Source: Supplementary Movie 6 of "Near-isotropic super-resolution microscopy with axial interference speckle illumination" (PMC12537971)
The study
The authors build a fluorescence microscope, AXIS-SIM, that lights the sample with changing random speckle patterns, with a silver mirror placed above the sample so that the light interferes along the depth axis. Images are computed from the intensity fluctuations across many raw camera frames. They test it on beads, fixed cells and live cells.

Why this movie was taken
It is an additional time-lapse of lysosomes in live, untreated human U2OS osteosarcoma cells, in a single focal plane. The lysosome dye described in the methods is LysoTracker Deep Red; orange is a display colour, brighter meaning more signal. Two panels show the same field: left, 'Deconvolved DL' (diffraction-limited speckle image after Richardson-Lucy deconvolution); right, the AXIS-SIM reconstruction. There are 30 time points 2.0 s apart, with the printed clock running from 2.0 to 60.0 s. The methods give 100 raw frames at 50 per second for each live-cell image, so each time point probably combines about 2 s of recording. Scale bar 5 µm.

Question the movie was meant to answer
How are lysosomes distributed in this plane, does each one change position over a minute, and how do the two image versions compare in showing this?

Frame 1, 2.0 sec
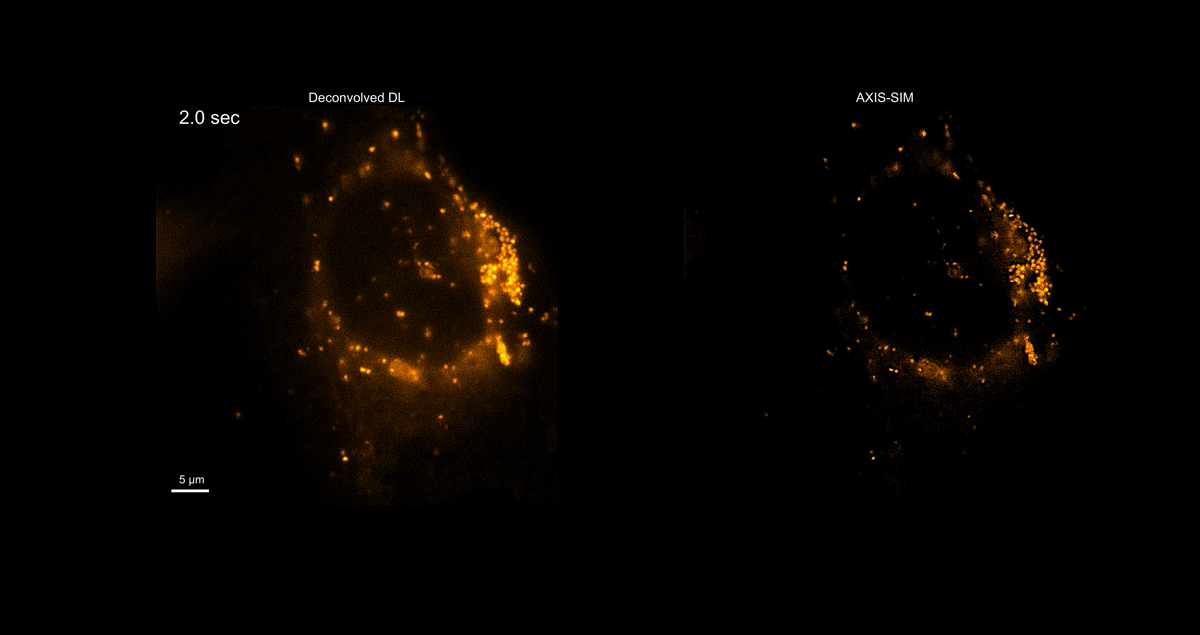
Lysosomes are the cell's acidic digestive compartments. Their V-ATPase pumps protons inward, and LysoTracker, a weak base, becomes protonated and trapped there, so signal reports acidic organelles, mostly lysosomes and probably some late endosomes. In other work, dynein carries lysosomes along microtubules toward the centrosome and kinesins carry them outward, with pauses, tethering to the ER and confined jiggling between runs. This untreated U2OS cell will show which of these behaviours each lysosome displays over a minute.

At the start, the lysosomes are distributed asymmetrically around the nucleus, the large dark oval that excludes the dye. Most crowd into a band against one flank, with a compact elongated group just below it. This may mark the centrosomal region, though no marker here confirms that. Others lie singly or in pairs around the nuclear rim, and only a few occupy outlying cytoplasm. Puncta within the nuclear outline, including a small ring-like group, probably sit in cytoplasm above or beneath the nucleus, or in its folds.

AXIS-SIM separates many neighbours in the crowd that merge in the deconvolved image and removes much of the haze, probably out-of-focus lysosomes and diffuse dye. Each image probably integrates about 2 s, so fast runs could blur; one frame cannot yet establish motion.

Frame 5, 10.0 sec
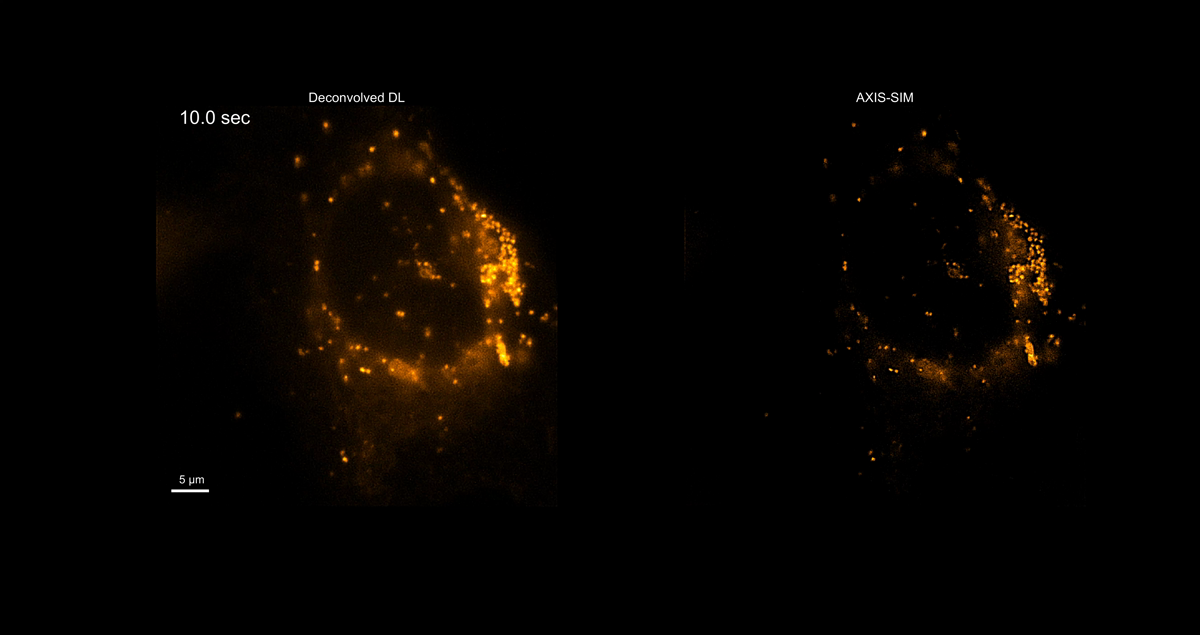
Most lysosomes stay confined over these eight seconds, but a few make directed moves along the cell margin toward the crowd. The clearest is a small lysosome in the short chain beyond the upper nuclear rim. It travels about 2.4 µm along the margin between 2 and 10 s, roughly 0.3 µm/s on average, and looks drawn out at 10 s, probably because it moves during the exposure. The brighter lysosomes of the same chain slide nearly 2 µm the same way while blurring into one soft patch, so they have moved, and probably changed depth, instead of losing acidity in place. A faint neighbour at the chain's outer end stays where it was, which argues against the whole margin being dragged inward. Transport along microtubules fits best, though neither motors nor tracks are labelled.

On the upper nuclear rim, another lysosome slides about 0.9 µm toward the crowded flank, half of it in the first two seconds, and then slows almost to a stop, a run followed by a pause.

The crowd, the elongated group and the ring-like cluster over the nucleus keep their arrangement. Tethering, crowding or balanced motor forces could each hold them there; the movie cannot tell which.

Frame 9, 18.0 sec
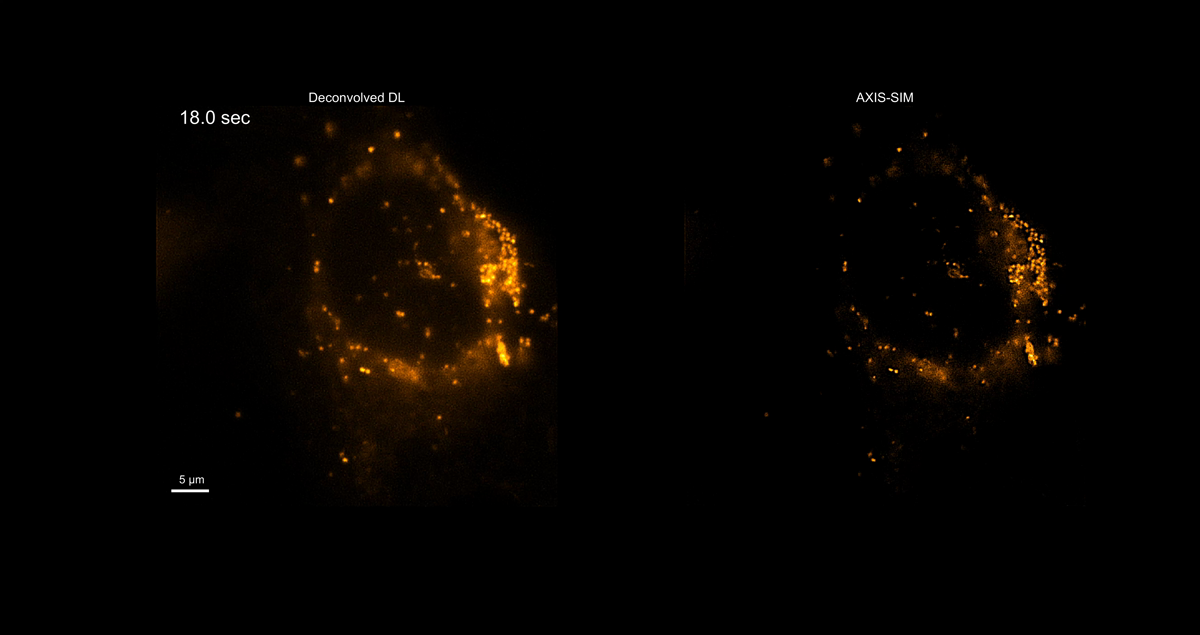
The small lysosome moving along the upper cell margin completes a long run in these eight seconds, while most others only jostle. Probably the same organelle as before, it covers a further 3.3 µm toward the crowd between 10 and 16 s, at about 0.55 µm/s, then nearly stops by 18 s beside the string of lysosomes that leads into the crowd. The whole trip is close to 6 µm. That distance, speed and abrupt halt fit microtubule motor transport, perhaps by dynein since it heads toward the nuclear region, but track polarity is not visible.

The lysosome that earlier slid along the nuclear rim barely moves sideways, and fades in both images until it is nearly gone by 18 s. It probably moved up or down out of the plane; loss of acidity or dye could look similar. Farther out, the topmost lysosome shifts about 0.6 µm and blurs into a dim patch, while its nearest neighbours stay sharp and bright after deconvolution, so uniform focus drift or bleaching cannot explain these losses.

The ring-like cluster and single puncta over the nucleus stay put. A small group just outside the elongated cluster rearranges by less than about 1 µm.

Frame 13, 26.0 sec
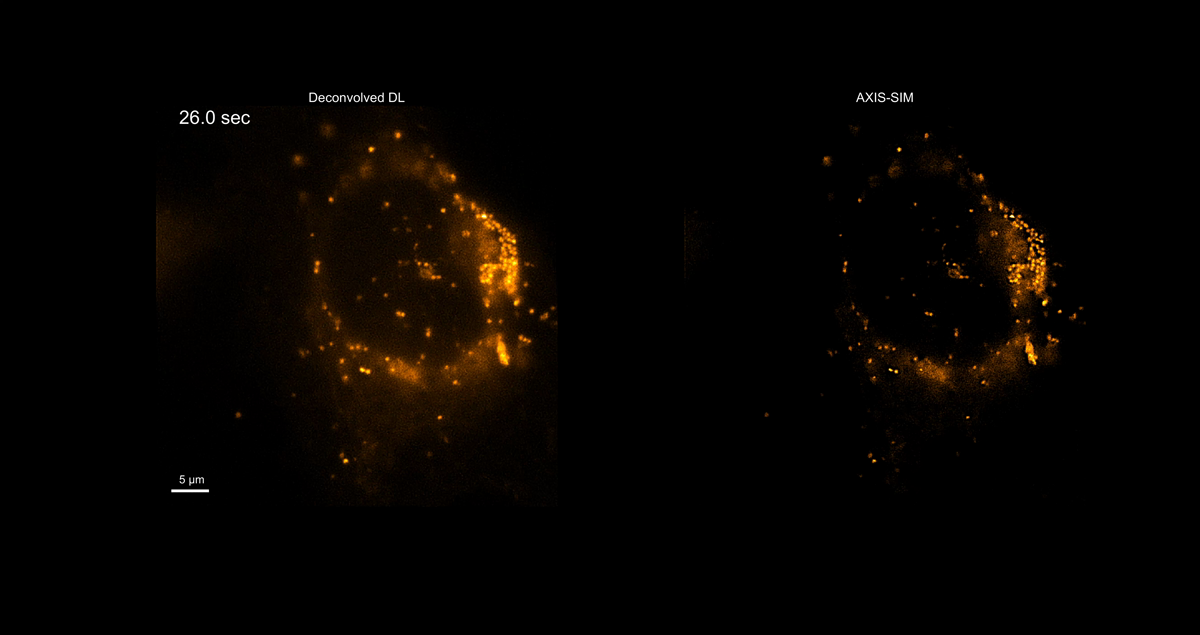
The crowd on the nuclear flank begins to come apart at its lower outer end. The outer lobe shifts a few tenths of a micrometre inward, toward the nucleus, leaving behind the bright lysosome at its tip, so that a gap opens between them; AXIS-SIM shows this more clearly than deconvolution. On the lobe's outer side, a blurred lysosome sharpens by 24 s and edges away from the crowd by about 0.4 µm. This part of the crowd is therefore loosely held, whereas its upper and inner parts, the ring-like cluster and the pairs over the nucleus keep their order. Motor pulling, a shift of the surrounding cytoplasm or a change in depth could each open the gap.

On the nuclear rim just above the crowd, a diffuse patch sharpens by 24 s into a distinct lysosome that is brighter still at 26 s, probably by moving into the plane. Whether it is the rim lysosome that faded earlier cannot be decided. The lysosome that made the long run along the margin appears to back up by somewhat under 1 µm and then rests, the kind of reversal expected when opposing motors share a cargo, though its identity is less certain here.

The small group outside the elongated cluster keeps rearranging over less than about 1 µm.

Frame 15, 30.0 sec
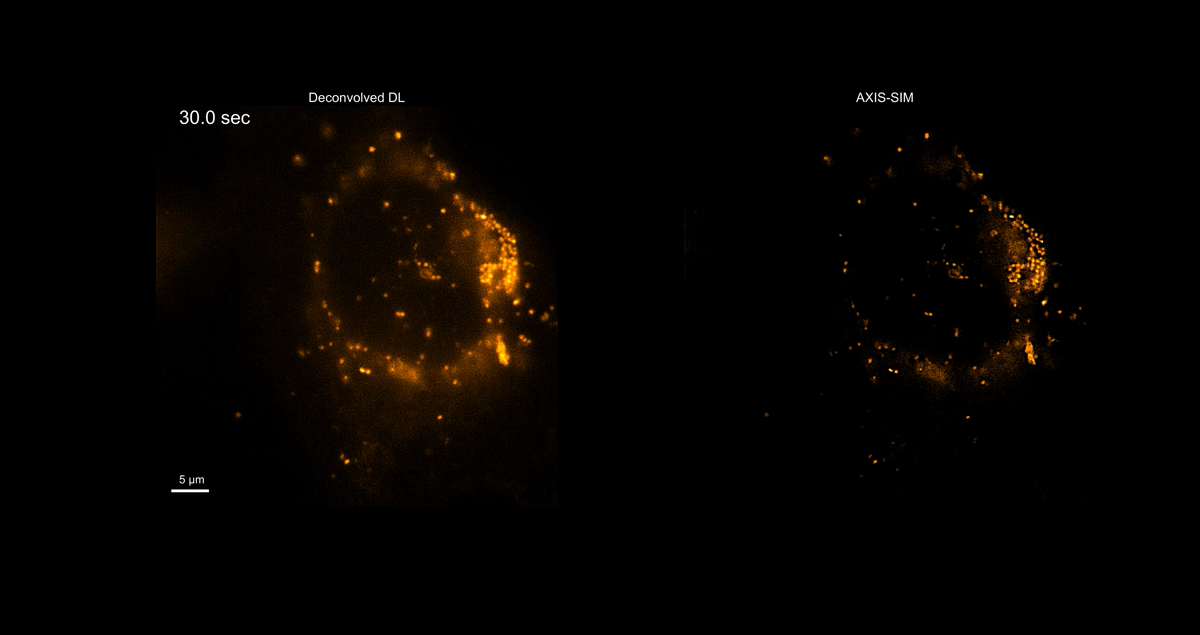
The crowd's outer lobe separates further from its tip lysosome over these four seconds, so that by 30 s AXIS-SIM shows an almost empty gap between them, while deconvolution shows a shallower one. The lysosome leaving the crowd's outer flank moves another 0.3 µm away. No long run appears, and the upper crowd, the ring-like cluster and the scattered puncta over the nucleus keep nearly the same neighbour spacing, so the loosening is local. The lysosome that came into focus above the crowd stays bright and creeps about 0.3 µm along the rim away from it; it has settled in the plane without being fixed in place.

The cytoplasmic haze and soft patches dim in AXIS-SIM, whose total signal falls by about a third, while the deconvolved signal falls only a few per cent and most sharp puncta persist. A blurred patch on the upper nuclear rim, away from the crowd, shows this well: it drops by more than half in AXIS-SIM but hardly changes after deconvolution. Reconstruction variability explains that better than bleaching, defocus of these organelles or loss of lysosomal acidity. It probably also makes the gap in the crowd look emptier than it is.

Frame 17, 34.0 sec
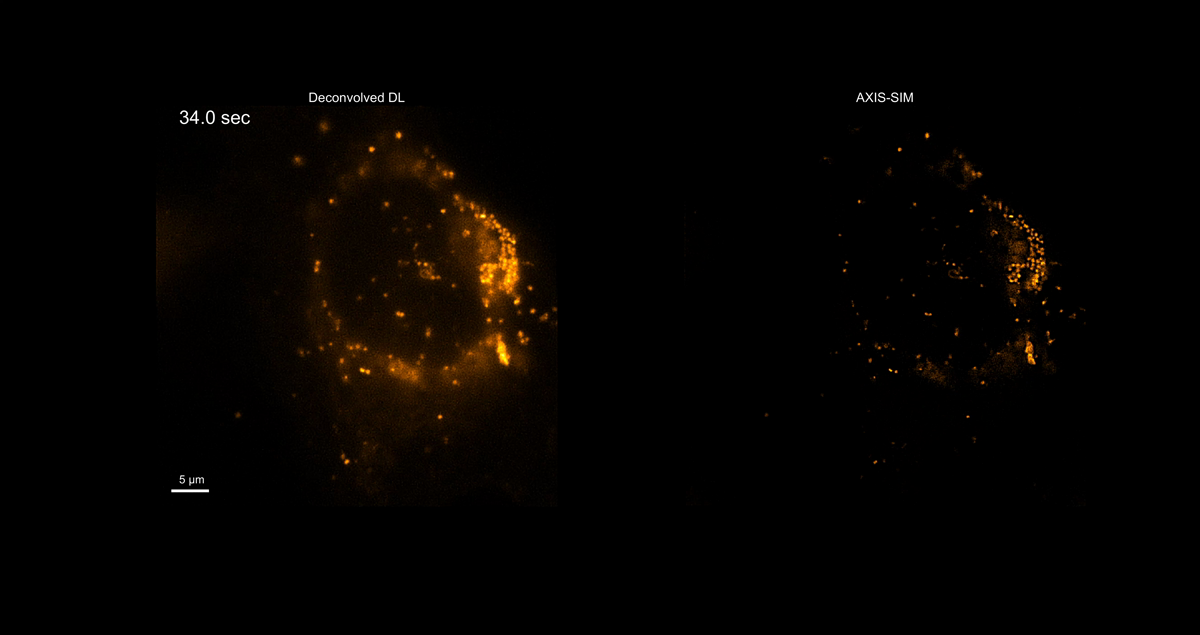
A lysosome completes its departure from the crowd's outer flank. It moves another 0.5 µm outward by 34 s, about 1.1 µm in the ten seconds since it sharpened, and now lies as a separate spot in both images. A rate near 0.1 µm/s is slow for a continuous motor run, so short steps or a pull from moving cytoplasm are equally possible. The crowd's outer lobe remains drawn inward, about half a micrometre from where it began, with its former tip lysosome left behind. Higher in the crowd, neighbours keep almost the same spacing.

Beside the elongated cluster, the small outer group stretches and partly separates over less than about 1 µm.

A faint linear structure just outside the upper part of this lobe has been present since the first time point, turning slightly, so it is not a lysosome caught in a run; a tubule or a short row of small acidic organelles fits better.

The AXIS-SIM signal falls by another third, with only a few per cent lost after deconvolution. In the same seconds two soft outlying lysosomes beyond the upper rim shrink to traces in AXIS-SIM but persist after deconvolution. They may have drifted in depth, but the general dimming of soft signal could alone account for it; loss of acidity is unlikely.

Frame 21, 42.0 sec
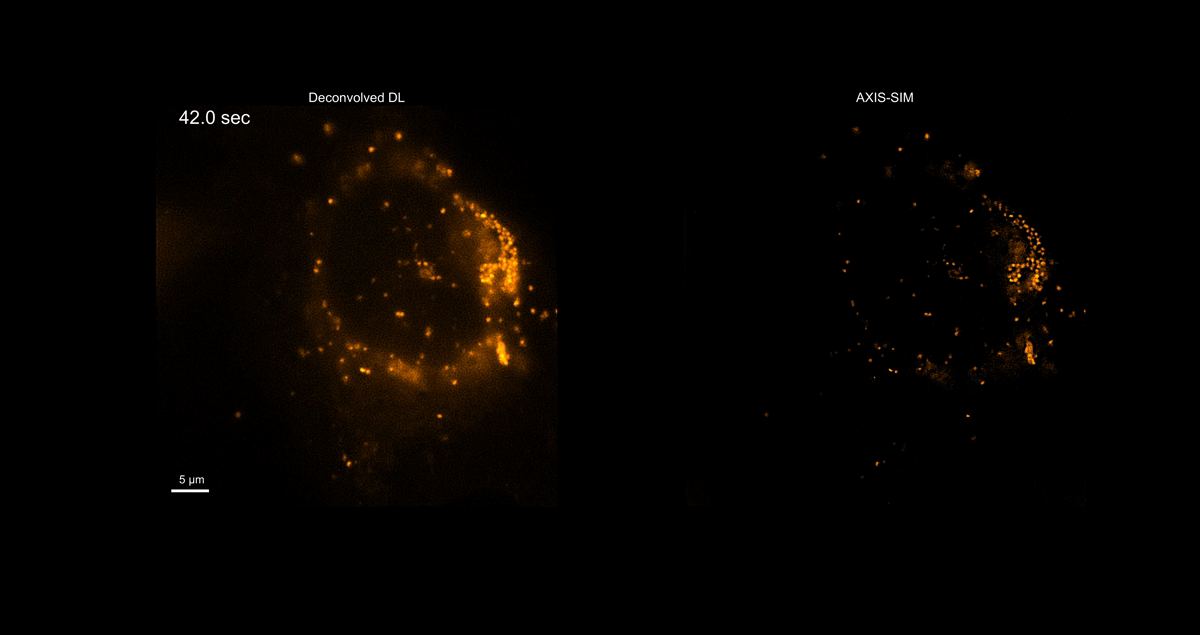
Lysosomes in outlying cytoplasm shift over short distances, while those over the nucleus stay confined. The topmost lysosome, nearly lost from AXIS-SIM at 34 s, moves roughly 0.6 µm and partly recovers there by 42 s, though it remains softer than at the start. It recovers while the rest of the AXIS-SIM image stays dim, and brightens somewhat after deconvolution too, which supports a change of depth with its acidic dye retained. In the outlying pair beyond the crowded flank, one member shifts by up to about 0.4 µm, a distance that either short motor-driven steps or nudging by the cytoplasm could produce.

The faint linear structure outside the crowd shortens toward its inner end.

Beside the elongated cluster, the small group spreads into separate puncta as its upper member moves about 0.8 µm toward the crowd. On the upper nuclear rim, a close pair becomes dominated by one lysosome, perhaps because its partner moved in depth or overlapped it. The crowd's outer lobe stays withdrawn from its old tip lysosome, and the lysosome that left its flank now holds its new position, so that rearrangement has paused. Higher up, most neighbours can still be followed, most legibly in AXIS-SIM.

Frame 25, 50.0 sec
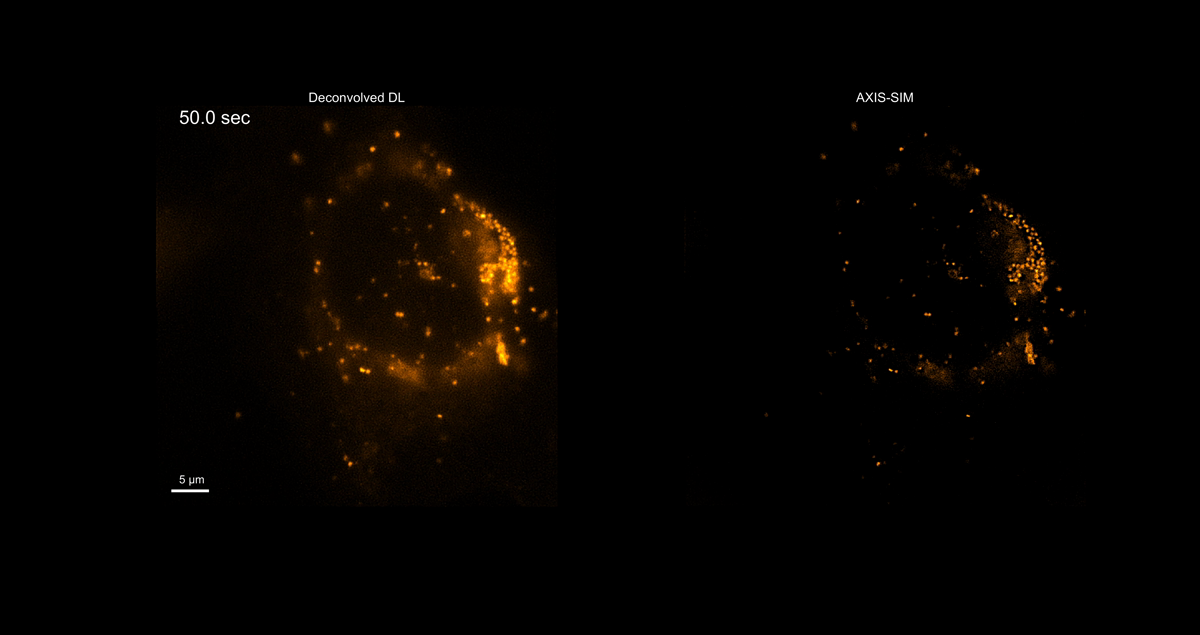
Most lysosomes remain anchored over these eight seconds, and none makes a clear long-range run. The ring-like cluster, the pairs over the nucleus and the pair on the far rim barely shift, and higher in the crowd neighbours keep their order. Beside the elongated cluster, the small group that had been spreading now holds its spacing, so that rearrangement has slowed. The outlying pair beyond the crowd also rests, its members moving less than about 0.2 µm.

The crowd's outer lobe is the exception. Its members continue to change places, and in AXIS-SIM the tip lysosome below it becomes bent and drawn out toward the lobe. This could be stretching of the organelle or a second small lysosome coming into focus beside it.

A lysosome beyond the upper rim dims in AXIS-SIM but stays bright after deconvolution, so it has probably drifted slightly in depth while remaining acidic. Haze around the elongated cluster and lower rim rises again in AXIS-SIM, though far from its earlier level, with no matching rise after deconvolution. This partial recovery strengthens reconstruction variability over bleaching or acidity loss as the explanation for the earlier dimming.

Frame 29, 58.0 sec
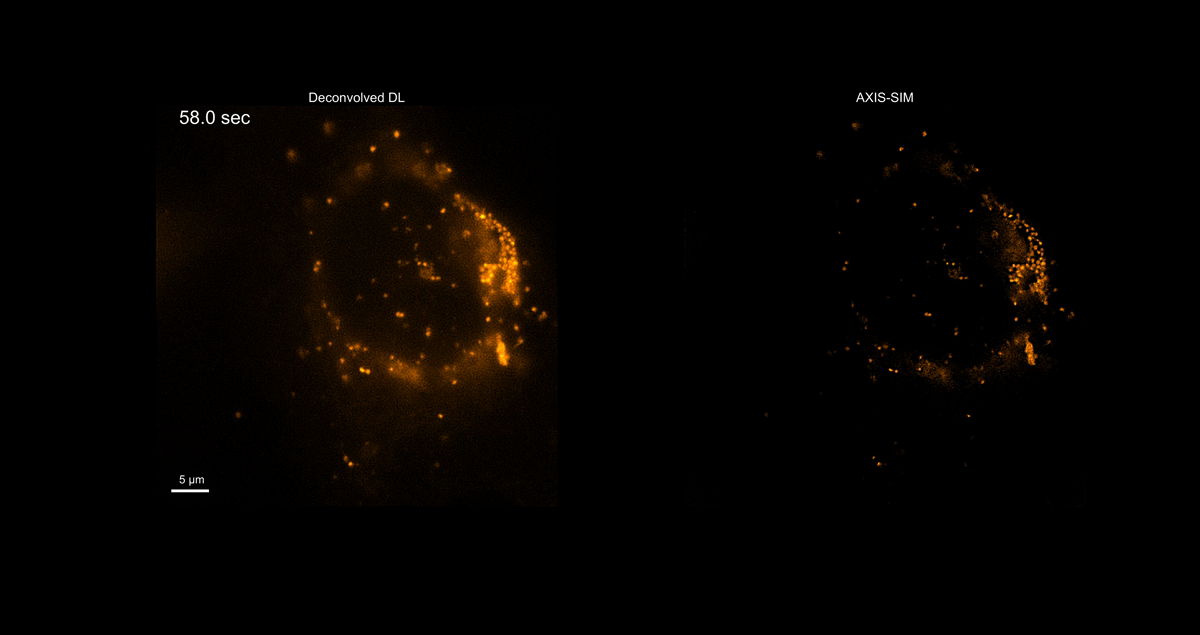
The crowd's outer lobe spreads outward again, reversing its earlier withdrawal. Between 52 and 58 s it moves back by about half a micrometre, a dark space opens on its inner side, and AXIS-SIM shows small lysosomes bridging the gap toward the old tip. The tip lysosome fades over the same seconds, by roughly a third after deconvolution, probably by changing depth. The lysosome that had left the flank drifts about 0.5 µm back toward the crowd. Neighbours shifting together and then back suggests that a common load, such as moving cytoplasm or an unlabelled organelle pressing from inside, carries them; individual motor runs would probably scatter them.

Beside the elongated cluster, one lysosome stays compact at 50 and 52 s, blurs from 54 s, and by 58 s is drawn out into a short streak pointing toward the cluster, seen best after deconvolution. A short motor-driven slide or a tubule being pulled from the organelle could produce this.

Beyond the upper rim, another lysosome creeps roughly 0.5 µm away from the nucleus while softening, so it is probably leaving focus with its acidic dye retained. The upper crowd, the ring-like cluster and the pairs over the nucleus keep their arrangement, indicating confinement that outlasts brief pauses between runs.

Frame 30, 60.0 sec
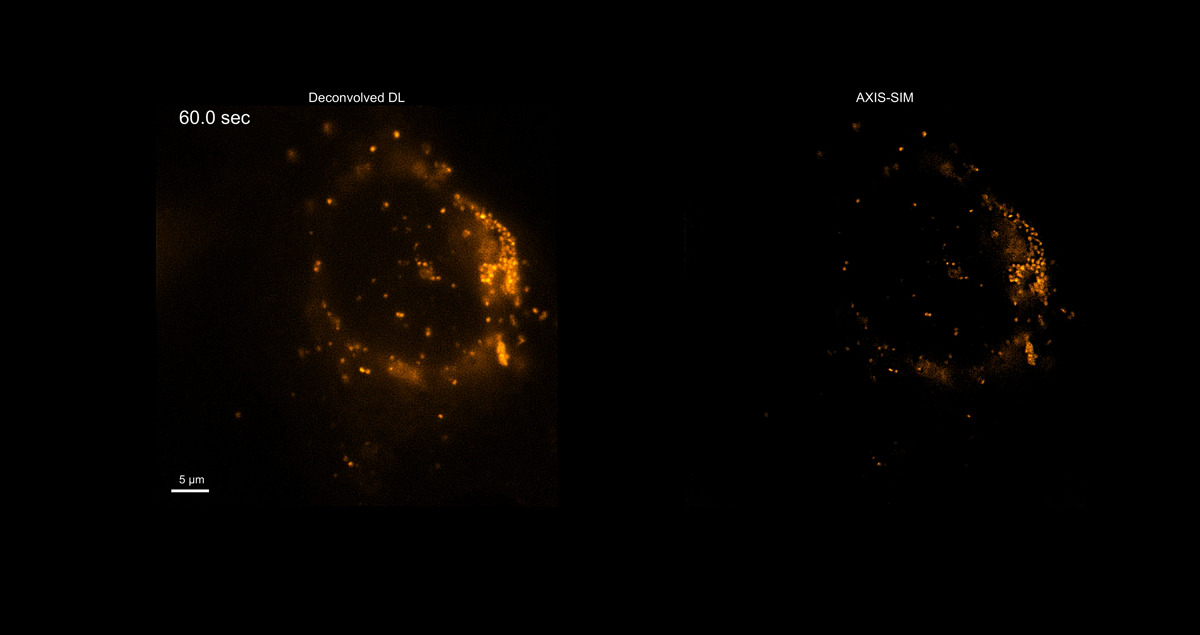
Two lysosomes beside the elongated cluster change shape in these last two seconds, while nearly all the others stay anchored. The one drawn out toward the cluster at 58 s shortens to a compact, slightly angular spot in almost the same place. That weakens my earlier idea of a slide toward the cluster and better fits a brief tug-and-recoil, or a tubule that retracted or broke. The lysosome just above it, round at 58 s, is now stretched over about 1 µm and displaced toward the crowd. It probably moved during the exposure or is being pulled, but the movie ends before this can be settled.

The ring-like cluster, the pairs over the nucleus and the upper crowd end the minute with most neighbours in order, while the crowd's outer lobe, after withdrawing and returning, holds the shape it had at 58 s. Lysosomes in this plane are therefore mostly confined near the nucleus, but a minority shift in position or depth, one patch of the crowd rearranged as a group, and one small lysosome made an early run of nearly 6 µm. AXIS-SIM best resolves crowded neighbours, whereas deconvolution better retains lysosomes leaving focus.

